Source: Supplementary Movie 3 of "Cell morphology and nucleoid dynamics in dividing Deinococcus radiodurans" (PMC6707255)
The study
The authors use live spinning-disk and super-resolution microscopy to follow cell shape and the nucleoid (the compacted genomic DNA with its bound proteins) through the cell cycle of D. radiodurans, a spherical bacterium about 2 µm across with several copies of a multipartite genome. Exponentially growing cells occur as diads (two joined cells).

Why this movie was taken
It is part of the basic description of the nucleoid over time. Live, exponentially growing, untreated cells carry the abundant DNA-associated protein HU fused to mCherry at its own gene (red, marks the nucleoid). No membrane or cell wall marker is shown, so cell outlines are not visible. Cells lie on a TGY2x agarose pad at 30 °C. Single panel; spinning-disk confocal, with 3D stacks (planes 100 nm apart) taken every 5 min; the printed clock runs from 0 to 175 min. How the stacks were turned into the 2D frames is not stated. Brightness was corrected for bleaching by histogram matching. Scale bar 5 µm.

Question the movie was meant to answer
Do the shape, number and arrangement of the nucleoids change as the cells grow, and if so how and when?

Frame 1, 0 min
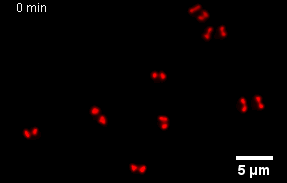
Each spot or bar here is the nucleoid of a *Deinococcus radiodurans* cell: several genome copies, each split among chromosomes and plasmids, folded into a compact body that HU binds throughout. HU-mCherry therefore reports where the DNA lies, while the envelope and any septum remain unseen. In growing cells, the genome must be replicated and shared between daughters as a septum closes across each cell. Known work shows that this species alternates its division planes, so the nucleoid must repeatedly reorient its separation. The movie asks whether nucleoid shape and number follow that cycle.

The population is unsynchronised, because different configurations coexist at time zero. Most nucleoids lie in pairs, as expected for diads. Some pairs are compact and round or oval, with centres only about 1 µm apart. Others, near the right edge and in the upper cluster, are rods or two-lobed dumbbells up to about 2 µm long, their lobes still bridged by HU signal. The two dumbbells at the right lie roughly side by side, probably the partner cells of one diad, each partway through partitioning its DNA. Without outlines, a close pair could be either two cells of a young diad or freshly separated sister nucleoids in one cell; later frames should help decide.

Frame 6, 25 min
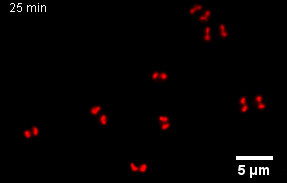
The nucleoids are being remodelled gradually, with compact ones elongating and already two-lobed ones thinning at the waist, yet no new nucleoid is clearly released in 25 min. In the diad left of centre, the rounder nucleoid has stretched into a short rod roughly perpendicular to the line joining the pair. In the stacked pair below the centre, the lower nucleoid has also lengthened, so the two now lie as near-parallel bars. Each member of these pairs is therefore reshaping as its own unit, which favours one nucleoid per cell of a diad, although sisters in a cell whose septum is closing remain possible. A new axis across the old one fits the alternating division planes.

In the right-hand diad, the HU signal linking the lobes falls from about two thirds to a little over two fifths of lobe brightness, while the lobe centres stay about 1 µm apart. DNA is thus gathering into the lobes more than the lobes are travelling. Ongoing replication and segregation probably drive both changes, while smaller shape shifts between time points suggest that the DNA stays mobile despite its compaction.

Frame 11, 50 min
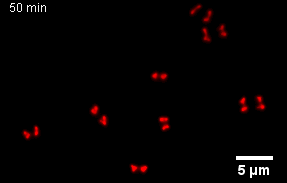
The nucleoids keep changing shape faster than they divide: over 25 min most are refolded, yet none clearly splits. In the diad left of centre, the upper nucleoid shortened from a rod into a ring-like body with a dimmer middle and then into a compact, lobed form, while its partner became branched. I earlier read that rod as an early sign of a new segregation axis; its reversal makes it better read as one passing conformation. The far-left diad shows the partners diverging, with one nucleoid now a slender rod and the other bent or three-lobed.

Partitioning is slower. The right-hand dumbbells remain faintly bridged, though in the outer one the lobes now spread across its long axis. In the upper cluster, one dumbbell has a forked end, so lobes may begin rearranging before they separate. Replication, segregation and thermal motion of a loosely constrained genome could all contribute, and rotation of an asymmetric nucleoid could mimic some shape changes.

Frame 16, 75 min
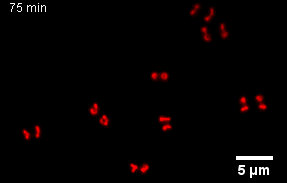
Several compact nucleoids are opening into rings while remaining single bodies, so the DNA is being rearranged within each cell rather than divided. In the diad left of centre, the branched nucleoid becomes an angular ring by 70 min and keeps its dim core at 75 min, while its partner forms a hook. A nucleoid in the central pair and another in the bottom pair also show rings; the bottom one has partly closed again by 75 min. HU-bound DNA probably folds around a DNA-poor core, and some hooks may be incomplete or tilted rings. Partner centres within several diads are about 0.2 µm farther apart, consistent with cell growth.

In the right-hand diad, the lobes stay linked: HU signal between them still reaches about a third of lobe brightness, only slightly below its level 25 min ago, and lobe centres have moved apart by only about 0.1 µm or less. Partitioning there has slowed to a gradual thinning. The outer dumbbell's upper lobe is already crescent- or ring-like, supporting the idea that sisters begin refolding before they fully separate.

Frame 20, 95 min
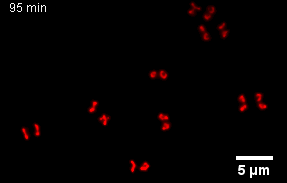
The cells are shifting their nucleoids between open and extended folds, at different paces. In the far-left diad, the partners that had diverged converge again: the bent nucleoid straightens by 85 min, and both then persist as near-parallel rods across the line joining the cells. This may be an alignment before segregation, although an earlier rod elsewhere reversed. Left of centre, the ring holds its dim core until 90 min, then becomes branched within 5 min, while its partner's hook turns into a two-lobed body. A stable ring can therefore refold abruptly, or tilt.

In the upper cluster, one curved rod has become two ring- or crescent-like lobes, again showing that sister DNA masses open while still close together, and another rod has forked at its end. The right-hand dumbbells' lobes are also elongating or curving as their centres edge apart to about 1.2-1.3 µm. The HU signal between them holds at about a third of lobe brightness, so the lobes are spreading apart and refolding without yet losing their link.

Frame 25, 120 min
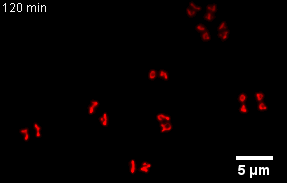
The most advanced cells now carry sister nucleoids that fold as separate units. At the right, each dumbbell has become two distinct bodies by 120 min, with a ring above a triangle in one and a small triangular ring above a rounder ring in the other. Their centres have drawn apart to about 1.4-1.5 µm, but HU signal in the gap still reaches about a quarter of lobe brightness, so DNA probably still links them. The upper cluster is at a similar stage: its four elongated nucleoids now read as about eight bodies, most clearly where one has resolved into an arc facing a U.

Left of centre, the branched nucleoid holds a cross shape for about 15 min, then one arm retracts, leaving a rod with a side lobe that lies obliquely in the diad. Its partner lengthens into a rod across the line joining the cells, then bends. DNA content and cell size probably increase, but neither splits. In the central stacked pair, the upper nucleoid opens into a long hook and the lower one into a ring with a wide DNA-poor core. In the central pair, one ring opens into a hook while its partner's core widens. A far-left rod also kinks, so the parallel alignment was not fixed.

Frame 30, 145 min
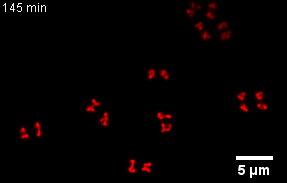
Several diads now move from reshaping to partitioning: their extended nucleoids gather DNA toward both ends and thin in the middle. In the bottom diad, the straight rod becomes a dumbbell by 130 min, and its lower end starts to curl by 145 min. Its branched partner opens into a V whose two arms remain joined at the vertex facing the dumbbell. The upper nucleoid of the central stacked pair goes from hook to two lobes with a thin bridge, and the bent far-left nucleoid draws into two bodies joined by a weak link. Its partner remains a curved rod, so the two cells are not strictly synchronous. These outcomes restore some support for my earlier idea that elongation across the diad precedes segregation.

Left of centre, the rod's upper end forks by 135 min and its lower end broadens while still linked, so sister masses again unfold before release. At the right, the HU signal between sisters fades steadily, from about a quarter of lobe brightness to about an eighth, leaving clear gaps by 145 min. Four nucleoids in a square suggest an emerging tetrad, although septa remain unseen. In the upper cluster, the gaps between sisters also deepen as each sister keeps its own changing fold.

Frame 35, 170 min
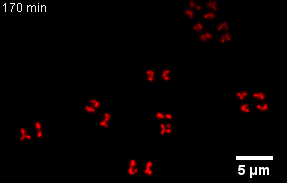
The leading cells are finishing partitioning, while others still lengthen or even step back. Left of centre, one nucleoid's forked and broadened ends separate by 165 min into an arc and a bar lying side by side across a narrow gap with weak HU signal, while its partner resolves into two end bars joined by an oblique link. In the central stacked pair, the upper nucleoid's lobes stay almost parted, and the lower one changes from a U to a narrow-waisted X by about 165 min. The straighter far-left rod stays continuous until 160 min, then pinches in its middle by 165 min.

Its partner goes the other way: the weak link between its two bodies strengthens from 150 min, and they form a three-armed body by 165 min. Because one link weakens as its neighbour's strengthens, a change of focus or brightness across the field is an unlikely cause, but the body could have tilted. The bottom V-shaped nucleoid swings and lengthens into a fork-ended rod about 1.9 µm long across the diad, joining its partner in the elongated state.

The four right-hand nucleoids lose nearly all HU signal between sisters and change among rings, crescents, bars and branches, consistent with daughters restarting their own folding cycle.

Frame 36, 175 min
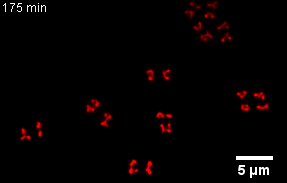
The sister nucleoids are refolding independently within 5 min, while their spacing barely changes. Left of centre, the newly parted bar becomes branched as its sister arc curls further. The neighbouring nucleoid keeps its oblique DNA link, but its upper end splits into two arms like the lower end, so sister masses unfold before that link is lost. In the central stacked pair, one compact lobe opens into an arch while the other stays a bar, and the X below becomes two upright bodies joined only near a low waist. The straighter far-left nucleoid has nearly parted: its two bodies are joined by HU signal only about a quarter as bright as the lobes, a drop from over half within 15 min.

Among the four right-hand nucleoids, one crescent closes into a ring and another straightens, which supports a renewed folding cycle in the daughters, although tilting could contribute.

Across the movie, folding is fast and reversible, whereas partitioning takes tens of minutes and is unfinished in several cells. Replication and growth probably drive the slow trend, and local DNA mobility the rapid refolding.

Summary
HU binds throughout the nucleoid of *D. radiodurans*, so HU-mCherry shows each cell folding its genome copies into one body and later sharing them between daughters. At 0 min the cells are at mixed stages: compact nucleoids sit in close pairs, while others are already rods or dumbbells. Until about 75 min, compact nucleoids stretch, shorten, branch and begin to open without dividing. Between 75 and 120 min many form rings, hooks, crosses or rods. Extended nucleoids mostly lie across the diad axis, and several become two-lobed by 130-145 min.

Cells that began with dumbbells finish first. The upper cluster goes from four elongated nucleoids to about eight bodies by 120 min, with gaps that then deepen, and the right-hand diad holds four separate nucleoids from about 145 min. One left-of-centre nucleoid parts by 165 min, and one far-left nucleoid nearly parts by 175 min. The central pair, compact at the start, still has two undivided crescent- or hook-shaped nucleoids at 175 min. Replication and growth probably set this slow trend, while DNA mobility drives refolding within 5 min.

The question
Yes. Shape, number and arrangement all change as cells grow. A typical course runs from compact body, through open or branched forms, to rod or dumbbell, then to two sisters that continue refolding. Steps can be skipped or reversed. The 0, 95, 145 and 175 min frames show this best: the central pair shows opening and spreading apart, the right-hand diad shows two nucleoids becoming four, and the bottom diad shows elongation across the diad.

The answer is partial. Shape change and eventual doubling are clear, but the timing relative to septation is not, because envelopes are invisible. Few cells are present, none clearly completes a compact-to-compact cycle, and tilt or projection may alter apparent shapes.

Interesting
First, DNA masses move apart slowly. In the right-hand diad, sister centres go from about 1.0 to 1.6-1.9 µm over 175 min, while the HU link falls from about two thirds of lobe brightness to almost nothing by 155-175 min. In the central pair, probably partner cells of one diad, centres go from about 1.0 to 2.1 µm with no division. Growth might carry much of this separation. Confidence is moderate; tracking origins with a membrane dye, with growth slowed, would test it.

Second, sister lobes form rings, crescents or forks before their link disappears, as in the upper cluster at 95 min and left of centre at 135-175 min. Folding may therefore be set locally, without completed segregation. I am fairly confident of the order, less so of the cause. Labelled loci with super-resolution imaging could test it.

Third, a weakened link can strengthen again, as in the far-left nucleoid after 145 min, though in the right-hand diad the late fading was steady. Unresolved DNA may persist, or the body may tilt. Confidence is low. A DNA dye in 3D would separate these. Inhibiting gyrase would test persistent linkage, because it is the only type II topoisomerase of this species and can decatenate DNA (PMC4863600).

